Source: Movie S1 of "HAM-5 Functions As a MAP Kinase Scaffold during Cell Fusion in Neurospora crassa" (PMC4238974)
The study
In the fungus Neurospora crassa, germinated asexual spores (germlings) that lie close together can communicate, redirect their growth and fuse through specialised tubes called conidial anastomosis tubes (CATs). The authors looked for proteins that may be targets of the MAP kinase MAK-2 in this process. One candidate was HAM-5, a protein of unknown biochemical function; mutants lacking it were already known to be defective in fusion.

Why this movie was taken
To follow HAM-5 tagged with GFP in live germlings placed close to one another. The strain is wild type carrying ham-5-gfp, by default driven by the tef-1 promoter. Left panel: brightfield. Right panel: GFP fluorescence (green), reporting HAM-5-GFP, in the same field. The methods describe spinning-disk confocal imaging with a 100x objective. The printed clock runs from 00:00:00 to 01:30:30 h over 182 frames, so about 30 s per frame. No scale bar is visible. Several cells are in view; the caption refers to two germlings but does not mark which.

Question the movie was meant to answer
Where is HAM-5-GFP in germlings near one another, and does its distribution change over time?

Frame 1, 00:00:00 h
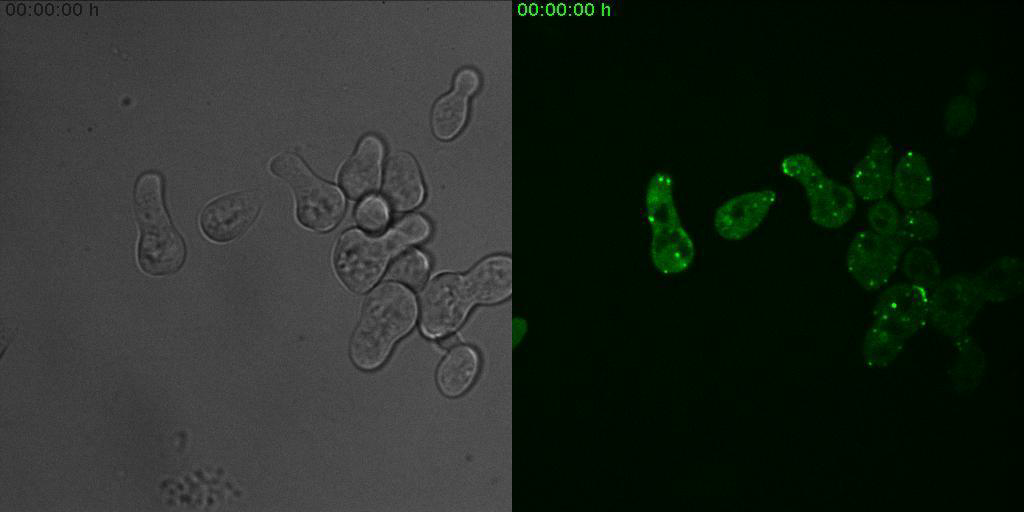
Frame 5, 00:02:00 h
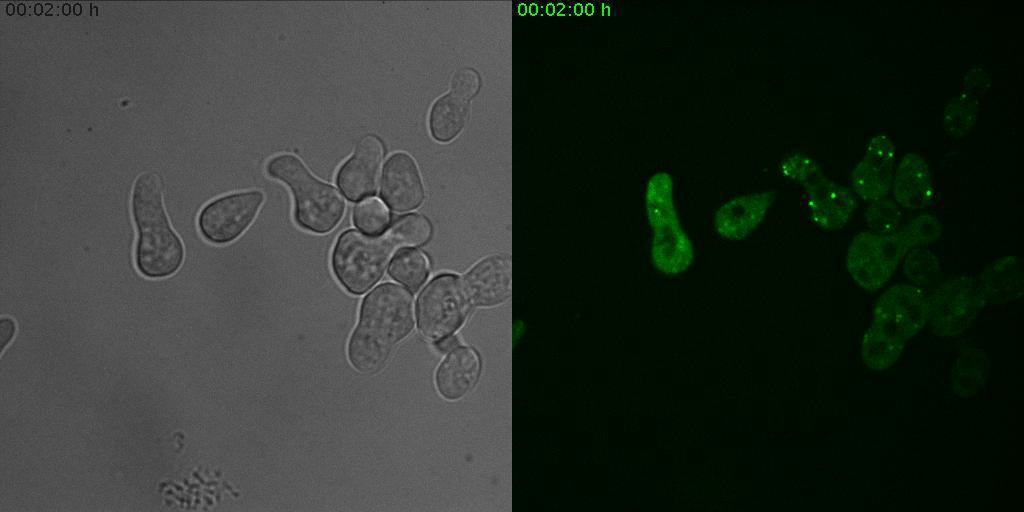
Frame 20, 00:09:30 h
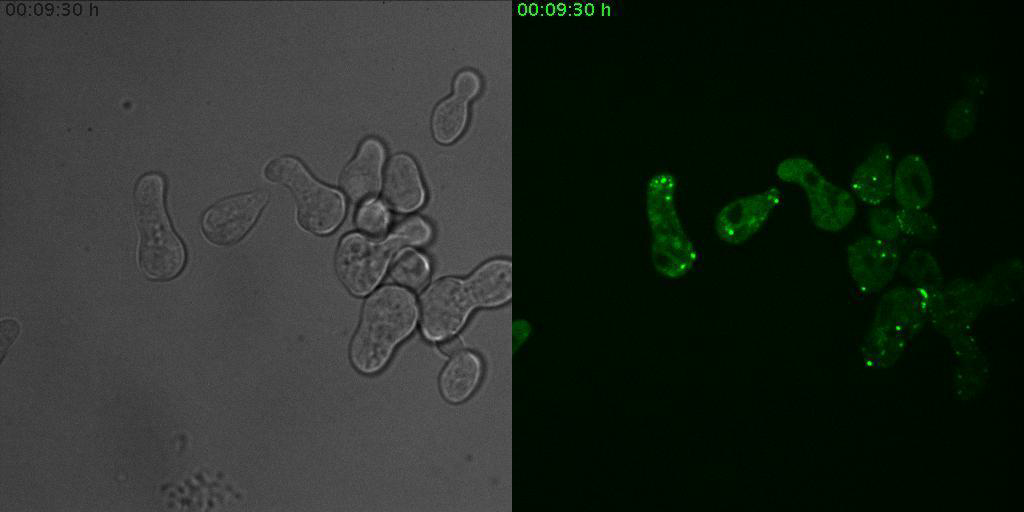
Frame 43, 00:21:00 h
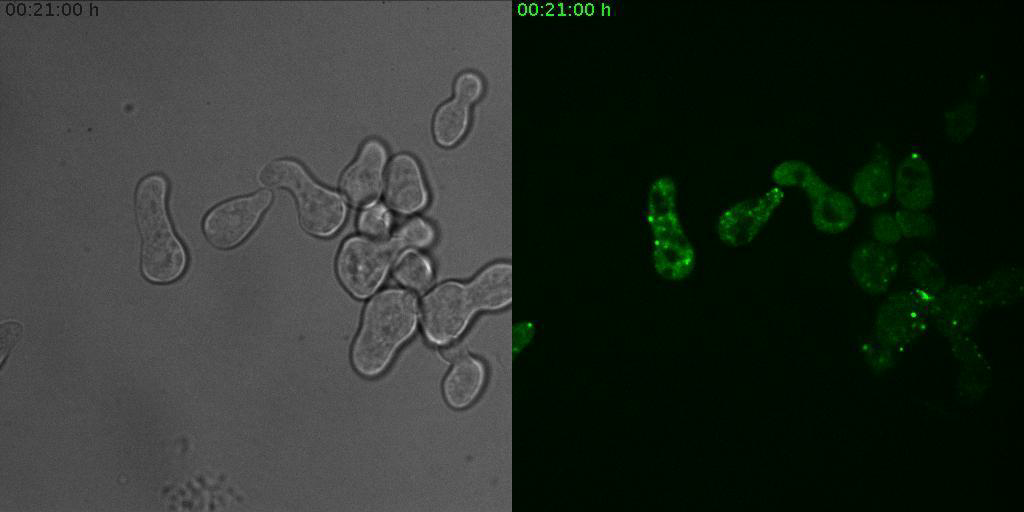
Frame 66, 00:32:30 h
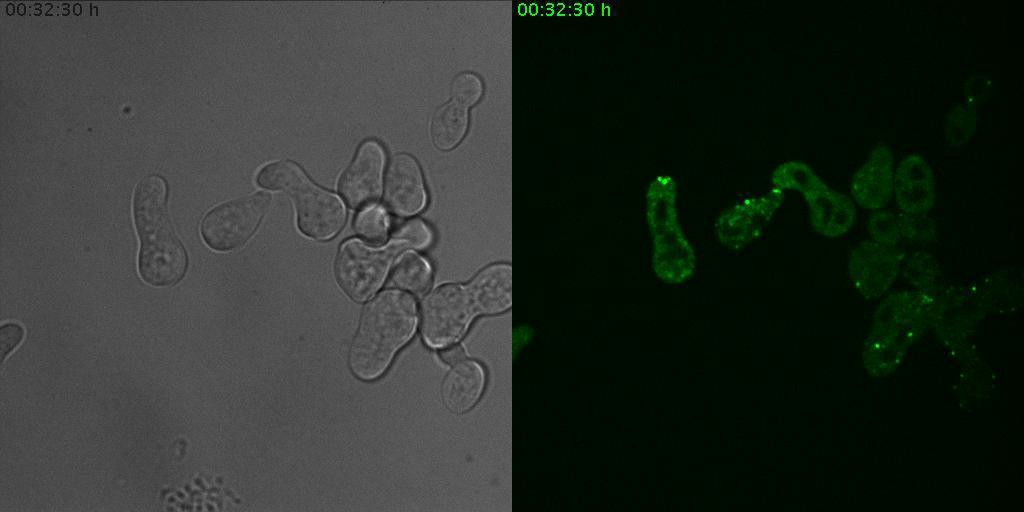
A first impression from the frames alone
HAM-5 assembly may be phase-ordered across a whole group of cells, not only within the facing pair. Frames: the upper clustered cell is punctate near 00:02, 00:10-12, 00:23-28, 00:36, 00:47-49, 00:58-01:02 and 01:09-01:12, close to the bent germling's loading times. The rounded and lower cells are punctate near 00:08-10, 00:18-21, 00:31, 00:38-43, 00:52-56, 01:04-01:07 and 01:15-01:21, closer to the tapered germling's turns and roughly opposite to the upper cell. The order upper, then rounded, then lower recurs in most cycles; the notes saw it only once and allowed for chance. Established knowledge: alternating recruitment is described for two facing germlings. Inference: each cell may respond to its neighbours' pulses, so a packed cluster could form two phase groups or carry a wave. Similar periods with a chance starting offset could also give this order.

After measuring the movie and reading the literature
Four germlings briefly pulse as two opposite groups
Neighbouring fungal germlings each clump and disperse the fusion protein HAM-5 about every 10-12 minutes, and 4 of the 5 cells examined fall loosely into two opposite-phase groups for part of the movie, but there is no stable order or wave through the clump and coupling between cells is untested.

HAM-5 gathers the MAK-2 kinases while two Neurospora germlings court. Movie S1 was made to show partners taking turns. The reader proposed that the whole clump shares a phase order.

Against it first. The order upper, rounded, lower is not stable. The rounded cell slips through the upper cell's cycle from 1.0 to .44 over five pulses and slides 0.28 cycle against the bent cell; the lower cell keeps no constant lag to the upper or rounded one and fits no group (p = 0.82). The clump without the facing pair shows no coherence (p = 0.52), and after 65 minutes the grouping is gone. No experiment here tests whether one cell drives another.

What is there: every named cell cycles, bent and upper at about 12 min, rounded 11, lower 10. Opposite cells share frames and the index barely follows sharpness, so this is not focus.

A test missing from my first version partly supports the reader. Bent and upper against tapered and rounded is the best of all eight ways to split these four cells, and exceeds surrogates after correcting for that choice (0.79, p = 0.027; interval shuffling p = 0.029). Adding the lower cell weakens it (p = 0.055). So 4 of 5 named cells form two loose, opposite groups, most clearly at 20-65 minutes. The evidence is modest: many cell sets and windows were tried, and without the tapered cell, already known to alternate with the bent one, it is not significant (p = 0.37). Upper and rounded cells may become a second courting pair; late tapered-bent unison suggests fusion. Both are inferences.

Movie S3 shows grouping of another form: four of four touching cells pulse together (p = 0.001), although the fusing germling had not mixed with its neighbours. But a distant cell is equally in time and its partner exactly opposite, so field-wide timing or similar periods could explain it as well as contact.

The source paper shows pairs, fused hyphae and a two-cell model, with no phases for unfused neighbours. Closest is the EOP-1 study: each germling has its own rhythm that becomes coordinated with a partner; Arthrobotrys behaves similarly. What remains new is a description of HAM-5 phases among more than two unfused neighbours, in two movies, cause unknown. Deciding it needs many clumps, longer z-stack records, distant-cell controls and ablation of one cell.

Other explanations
1. Independent oscillators of similar period with chance offsets (about 35%). For: drifting lags, pair tests at null, grouping vanishes after 65 min. Against: corrected p about 0.03 under two different nulls.
2. Shared start or field-wide timing (handling, light, temperature), then drift (about 15%). For: L,U,R,W,X in phase in minutes 1-15 (0.90, p=0.003; one of 21 windows, chosen afterwards), lost by 30-45 min (0.12); in S3 a distant pair keeps the same timing; scattered S1 cells (L,E,D with T or B) reach p=0.06 at 20-65 min. Against: same scattered sets p=0.58-0.68 over the whole movie.
3. Whole-cluster order or travelling wave (about 4%). Against: W joins no group, U,R,W,X p=0.52, order reverses between cycles.
4. Focus, saturation or spill-over (about 1% for main cells). Some pixels saturate. Small cell P overlies R/Q and was not used.

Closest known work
Nearest: PMC13075794 (opened, passages; PLoS Genet 2026): N. crassa germlings have a cell-own EOP-1 rhythm that becomes coordinated with an approaching partner and is simultaneous in a young fused network. Left as new: the protein (HAM-5 puncta, in bystanders) and phases across more than two unfused neighbours. It states that SO and the MAK-2 module join only after coordination.
PMC10522335 (opened, passages; eLife 2023): Arthrobotrys monologue entrains to antiphase dialogue; pairs and a two-cell model.
PMC4238974 (source, opened): alternation in pairs, unison after fusion.
PMC4239118 (opened, passages): HAM-5 oscillation in two germlings.
PMC6455062 (review): seen in search only, not opened. Five searches found no multi-cell phase report.

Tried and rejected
- First version said there was no grouping: the first-order order parameter (five cells 0.18, p=0.998) cannot see two opposite groups. The missing tests corrected this.
- Ungrouped second-harmonic test: full movie p=0.092, 20-65 min p=0.29, 65-87 min p=0.021. The last value does not match the reader's groups (same window p=0.26 for that grouping) and is one of many windows.
- U,R,W at 20-65 min p=0.029, but full movie p=0.105 and 65-87 min p=0.61: not kept.
- Distance effect in S1 (Spearman -0.35, p=0.004): regions are not independent.
- B-P locking (p=0.008): overlapping cell. T-U p=0.03 and B-V p=0.05: uncorrected.
- W-S locking (p=0.001): shared bright junction, possibly fused or bleeding through.
- S3 focus artefact: rejected, PR1 is opposite to PR2 beside it and sharpness correlation is -0.11 to 0.15. Background flashes at 32 and 52 min clipped.
- A check tests with hand-completed event lists or selected cells: replaced by checks.
- S2 neighbour trace: not used.

